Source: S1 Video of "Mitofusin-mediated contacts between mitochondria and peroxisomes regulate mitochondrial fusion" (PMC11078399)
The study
The authors work in budding yeast (Saccharomyces cerevisiae) and ask whether Fzo1, fatty acid desaturation and contacts between peroxisomes and mitochondria influence the shape and dynamics of the mitochondrial network.

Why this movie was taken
It is an example of the live recordings used to score mitochondrial dynamics in single cells. The cells carry genomically tagged OM45-GFP (green), a mitochondrial outer membrane protein; peroxisomes and cell outlines are not shown. The matching figure names strain MCY1936; the exact genetic condition of this cell is not stated. Cells were grown in dextrose medium at 30 °C and imaged live by structured illumination microscopy (resolution about 120 nm). Single panel. The caption gives one image every 10 s for 1 min, but the file seems to hold more distinct frames than that, so the total duration is uncertain. No clock is printed. Scale bar 1 µm. The authors added a yellow arrow, which the caption does not explain.

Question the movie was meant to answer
Do the mitochondria change in shape or in their connections during the recording, and if so, where and when?

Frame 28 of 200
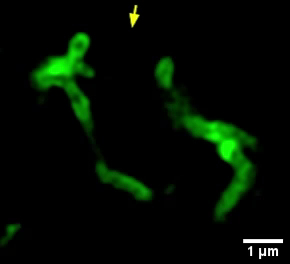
Yeast mitochondria form a branched tubular network, usually lying just under the cell cortex, and its shape depends on the balance between fusion and division. From other work, Fzo1 tethers and fuses outer membranes, Mgm1 fuses inner membranes, and the dynamin Dnm1, recruited through Fis1, constricts and cuts tubules. Fusion mixes contents and mtDNA, while division yields pieces that can be moved and inherited. OM45-GFP marks the outer membrane, so this recording can show whether tubules join, split or reshape, but not which proteins act or whether peroxisomes touch them.

At this moment the network is tubular rather than fragmented, in two main stretches with no visible link between them. One has a crowded, branched end with a short side branch and a rounded tip whose darker centre suggests membrane around a lumen, or a small loop. It narrows to a faint strand, near the resolution limit, before widening again: possibly a constriction or stretched tubule, or a part leaving focus. The other stretch forks beside a bright knot, probably overlapping or folded membrane, and a dim segment separates it from a rounded piece. That piece may be detached, or connected out of focus. The arrow points toward the gap of about 1.5 µm between the two stretches. The opening card names this a mitochondrial fusion event, so the arrow probably marks where the authors scored one; that is their reading, and one frame cannot show fusion or division.

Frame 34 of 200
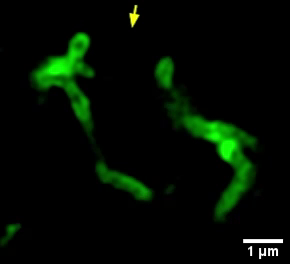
The mitochondrial network did not visibly change over this interval: both stretches keep the same outline, branches and tips, and no tubule joins, splits or retracts. The faint OM45-GFP strand still spans the narrow part of the first stretch, neither thickening nor breaking, and the dim segment next to the rounded piece of the second stretch is just as uncertain as before.

This is weak evidence that the mitochondria are stable. Tubules in living yeast usually shift at least slightly within seconds, yet even the fine texture of the dim segment is preserved here. The file is therefore probably holding a single acquisition over several frames, with little or no biological time passing. The thin strand remains a site to watch, since it could be a tubule under tension, a constriction before division, or membrane partly out of focus, and nothing here separates these.

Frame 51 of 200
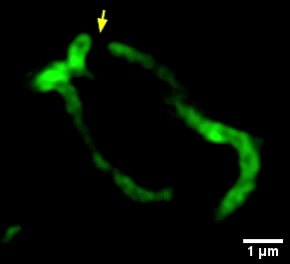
The mitochondrial network is now remodelling. The former rounded piece of the second stretch has become a slender tubule, with its leading end about 1.3 µm closer to the first stretch. The gap at the arrow has narrowed to roughly 0.4 µm, still well above the resolution limit, so the two have approached but not visibly fused. Such reach probably comes from actin-based transport or cortical tethering pulling on the tubule, though membrane tilting into focus could contribute. Approach of this kind would let Fzo1 on opposing outer membranes dock.

Dim, beaded OM45-GFP now lines up behind that tubule, favouring a thin or partly out-of-focus link over full detachment, although it nearly vanishes at one point. The bright knot at the fork has opened into a smooth bend, supporting overlap or folding, though a bright patch remains beside the bend, so some membrane probably still overlaps there. Side branches on both stretches have faded or shortened, while the first stretch's lower arm has lengthened by about 0.5 µm and gained a narrow point. That could mean stretching or constriction; division is not shown.

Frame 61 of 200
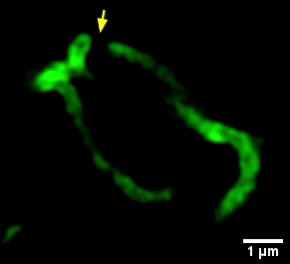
The mitochondrial network did not visibly change over this interval. The slender tubule stays about 0.4 µm short of the first stretch's rounded tip, with no OM45-GFP bridging the gap, so the outer membranes have approached but not visibly fused. The thin points in the first stretch's lower arm and in the link behind the slender tubule have neither broken nor filled in.

Because even fine membrane texture is preserved, this is probably one acquisition held over several frames, as before. It therefore cannot show that the tips have paused or docked. The earlier approach may likewise have appeared as a step between acquisitions. If that step took about 10 s, 1.3 µm would mean an average of roughly 0.13 µm/s. Yeast actin cables, the tracks for mitochondria, extend at about 0.3 to 1 µm/s in other work (PMC4480850), so actin-based movement could account for the approach, although its speed alone does not exclude membrane moving into focus.

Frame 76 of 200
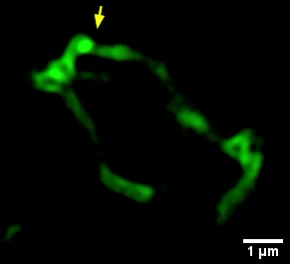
The mitochondrial network is making a contact in one place while thinning or breaking in others. The slender tubule has closed the 0.4 µm gap, and OM45-GFP now runs without a visible break through a narrow neck into the first stretch's tip, where a bright spot suggests overlapping or end-on membrane. This fits docking or outer membrane fusion, the step Fzo1 mediates. At about 120 nm resolution, tightly apposed membranes would look the same, and without a matrix marker inner membrane fusion cannot be judged.

The first stretch's thin strand now has a gap of roughly 0.5 µm. The piece beyond it is shorter and thicker, and its own narrow point has filled in, as expected if a stretched tubule broke and recoiled. The second stretch has also thinned to a faint trace where its bright spot lay, leaving a short segment beside a small loop. Dnm1-driven division is plausible at both sites, but so is membrane leaving focus, so lasting separation would be the better test.

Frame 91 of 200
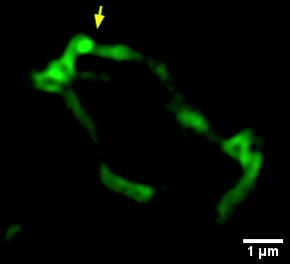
The mitochondrial network did not visibly change over this interval. The slender tubule still meets the first stretch's tip through the narrow neck, and the gap in the first stretch's lower arm has neither widened nor closed. The faint trace between the short segment and the small loop also persists.

Because the fine OM45-GFP texture is again preserved, this is probably the same acquisition held over several frames. It therefore does not yet supply the test of lasting contact or lasting separation: a docked pair of outer membranes, a fused tubule and a brief touch all remain possible at the neck.

One caution on the earlier reading of breakage and recoil: a barely detectable trace of signal lies within the lower arm's gap, so a very thin or out-of-focus tubule could still join the two pieces. If Dnm1 has cut here, the ends should move independently in the next acquisition.

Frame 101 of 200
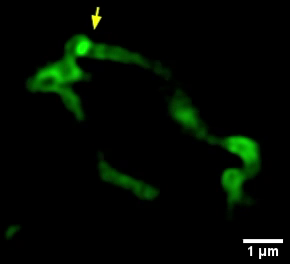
The mitochondrial network has remodelled again, and the contact at the arrow has outlasted the change. OM45-GFP still runs from the slender tubule into the first stretch's tip, and the narrow neck has broadened to nearly tubule width. This favours outer membrane fusion over a brief touch, although a tightly docked pair could still look continuous, and the bright spot could be overlap.

The first stretch's lower arm has shortened by about 0.6 µm and thickened, while the piece beyond it has barely moved, widening the gap to about 0.9 µm. Such independent movement supports division, probably by Dnm1, with recoil of one end, though tilting out of focus remains possible.

The second stretch has bent into a hook, and its lower end now has a rounded head with a darker centre, probably a curl or end-on tubule. The thin trace beside the former small loop is now clearer and unbroken, which weakens my earlier suggestion of division there. Behind the slender tubule, the dim link has faded further and may be interrupted.

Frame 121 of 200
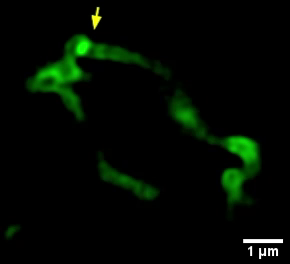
The mitochondrial network did not visibly change over this interval. OM45-GFP still runs from the slender tubule into the first stretch's tip, the lower arm and the detached-looking piece beyond it remain about 0.9 µm apart, and the second stretch keeps its hook and rounded head.

Fine membrane texture is again preserved, so this is probably the same acquisition, not a pause in mitochondrial movement. Changes have been noted at frames 51, 76 and 101, which would fit each image being held for about 25 frames. If images are 10 s apart, as the caption says, the join at the arrow has been seen in only two acquisitions, so its persistence over roughly 10 s supports outer membrane fusion but does not exclude stable docking by Fzo1. The same limit applies to probable division of the lower arm: lasting separation rests on few time points. The faint, possibly interrupted link behind the slender tubule is also unresolved.

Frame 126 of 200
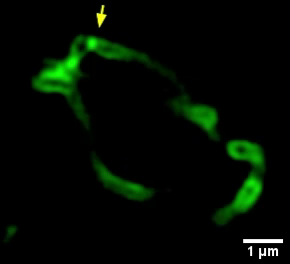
The network has reshaped again, and the join at the arrow has survived a third acquisition. The slender tubule and the first stretch's tip remain linked by OM45-GFP. The bright spot between them has shifted by about 0.25 µm toward the slender tubule, uncovering a dark-centred tip in almost the same place as the one seen before contact. The spot was therefore probably membrane lying over the tip. Lasting contact while both partners reshape favours outer membrane fusion, but a tip that keeps its own closed outline would also suit stable docking or overlap. The link behind the slender tubule is now a faint, nearly continuous thread, favouring a thin tubule over a break.

In the second stretch, the thin strand has given way to a gap of roughly 0.2–0.3 µm between a tapered end and a rounded one. This fits division, probably by Dnm1, or membrane leaving focus. Below it, the hook has straightened as its lower part swung outward, still joined to the bend by a dimmer segment.

Division of the first stretch's lower arm now looks less certain: the shortened arm has extended again, and two tapered ends point toward each other about 0.5–0.6 µm apart, with a faint trace reaching part of the way.

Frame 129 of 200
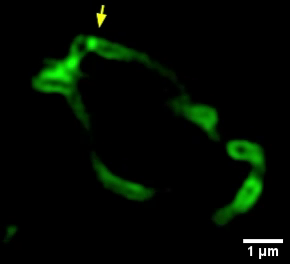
The mitochondrial network did not visibly change over this interval. OM45-GFP still joins the slender tubule to the first stretch's tip, with the bright spot and the dark-centred tip in place. The gap of roughly 0.2–0.3 µm in the second stretch has neither closed nor widened, and the dimmer segment below the bend still links its two parts.

Even the fine membrane texture is preserved, so this is probably the same acquisition as at frame 126, and it adds no new time point for the join or for either possible division. The next real change should be informative at the second stretch's gap: if Dnm1 has cut there, the tapered and rounded ends should move independently, whereas a tubule that had only dipped out of focus could reappear between them. The faint trace in the first stretch's lower arm remains equally unresolved.

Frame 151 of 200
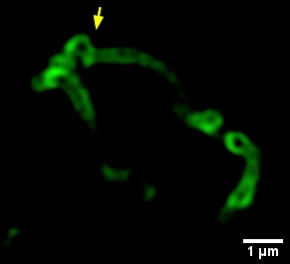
The network has reshaped again, and the join at the arrow has lasted into a fourth acquisition. The slender tubule now runs at nearly even width into the side of an arched end of the first stretch, and the bright OM45-GFP spot has gone. That spot was therefore probably overlapping or end-on membrane that has since unfolded. The lasting, full-width join favours outer membrane fusion, but a line of OM45-GFP brighter than the tubule still crosses between it and the arch's dark interior. That could be membrane above or below a fused branch point, or the intact wall of a docked partner.

In the second stretch, the gap has narrowed to about 0.1–0.2 µm, near the resolution limit, with a weak trace now spanning it, and the dim segment below the bend has filled in. The facing ends have not parted, so division there looks less certain, although divided ends could lie side by side or refuse.

The detached-looking piece below the first stretch's lower arm is now two dim remnants about 0.5 µm apart. Dnm1-driven fragmentation should largely conserve outer membrane, yet this region has lost about two thirds of its signal while the rest of the network lost about a tenth, so most of the piece has probably left focus. The thread behind the slender tubule is again interrupted, weakening my earlier case for continuity.

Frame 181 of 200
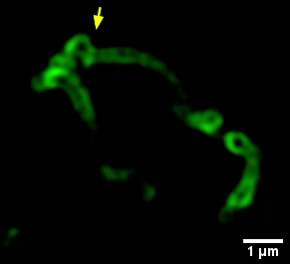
The mitochondrial network did not visibly change over this interval. OM45-GFP still joins the slender tubule to the arched end of the first stretch, and the narrow gap in the second stretch and the two dim remnants are as before.

A 25-frame hold predicted a new image by about frame 176, yet even fine membrane texture is preserved. Because every earlier step brought visible remodelling, this is more likely the last acquisition held longer than a sudden arrest of mitochondrial movement. Only six distinct images have been shown, which at 10 s spacing cover about 50 s, one interval short of the minute the caption gives.

The join therefore still rests on four acquisitions, or about 30 s if that spacing holds. Outer membrane fusion, probably through Fzo1, remains the best reading, but stable docking is not excluded and inner membrane fusion is untested. The apparent breaks elsewhere gain no support as Dnm1-driven divisions, since out-of-focus membrane could still connect the pieces.

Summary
The yeast mitochondrial network is a set of membrane tubules reshaped by movement, fusion and division. OM45-GFP outlines their outer membrane. At frame 28 it showed two tubular stretches about 1.5 µm apart at the arrow. By frame 51 one stretch had extended a slender tubule, or one had come into focus, leaving a gap of about 0.4 µm. By frame 76 the tubule met the other stretch's tip. The join then lasted through the remodelling seen at frames 101, 126 and 151, which favours outer membrane fusion, the reading given on the file's opening card.

Elsewhere the network thinned. The first stretch's lower arm opened a gap by frame 76, and the second stretch showed a narrow gap from frame 126, spanned by a weak trace from frame 151. These fit division or membrane leaving focus. In the paper's companion fission recording, a tubule pinches to a thin neck over several acquisitions and then leaves two bright, rounded ends. The lower arm's tapering ends and lost signal look less like that.

The file holds six distinct acquisitions, each for about 25 frames and the last for about 50. If they are 10 s apart, they cover about 50 s, and the join was followed for about 30 s.

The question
Partly answered. The mitochondria clearly change shape: tubules lengthen, bend and curl, as frames 28, 61, 101, 126 and 181 show. A new connection forms at the arrow between the acquisitions shown at frames 51–75 and 76–100 and persists to the end, making this the best-supported change. Fusion is likely, but a bright wall still separates the tip's dark interior from the tubule at frames 126 and 151. In isolated yeast mitochondria, docked outer membranes lie less than 3 nm apart (PMC4929004), far below the roughly 120 nm resolution here, so docking could look continuous. Inner membrane fusion cannot be judged.

Loss of connections is less certain. The lower arm (frames 76 to 181) and the second stretch (frames 126 to 181) show gaps that faint signal or focus could explain. One cell of unstated genotype cannot show what Fzo1, desaturation or peroxisomes contribute.

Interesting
1. The slender tubule stays dimmer than the first stretch's branched end after they join, at about 0.5–0.75 of its brightness, and does not even out over the four acquisitions. More overlapping membrane in the branched end is the simplest cause, but OM45-GFP may mix slowly through the junction, the membranes may only be docked, or the tubule may lie partly out of focus. Photobleaching one side and watching for loss on the other would test outer membrane continuity; a photoactivated matrix protein would test full fusion.

2. The branched end stays within about 0.1 µm of its starting place while tips and arms move by 0.5 µm or more. It may be anchored at the cortex, perhaps by Num1, whose complex forms three to five stable cortical clusters that hold yeast mitochondria (PMC11883241). Confidence is moderate for the stability and low for the cause. Labelling Num1, then deleting it, would test this.

3. Rounded, dark-centred ends appear beside narrow points, most clearly at frames 126 and 181. A resolved tubule interior is the likeliest reading: structured illumination shows yeast outer membrane as a tube around the matrix in other work (PMC12215465), and the companion recording shows similar hollow tubules and ends. Curled tubules or swollen ends after division remain possible. Confidence is moderate for a resolved interior and low for why the ends round up. Fast z-stacks with a matrix marker and tagged Dnm1 would separate these.

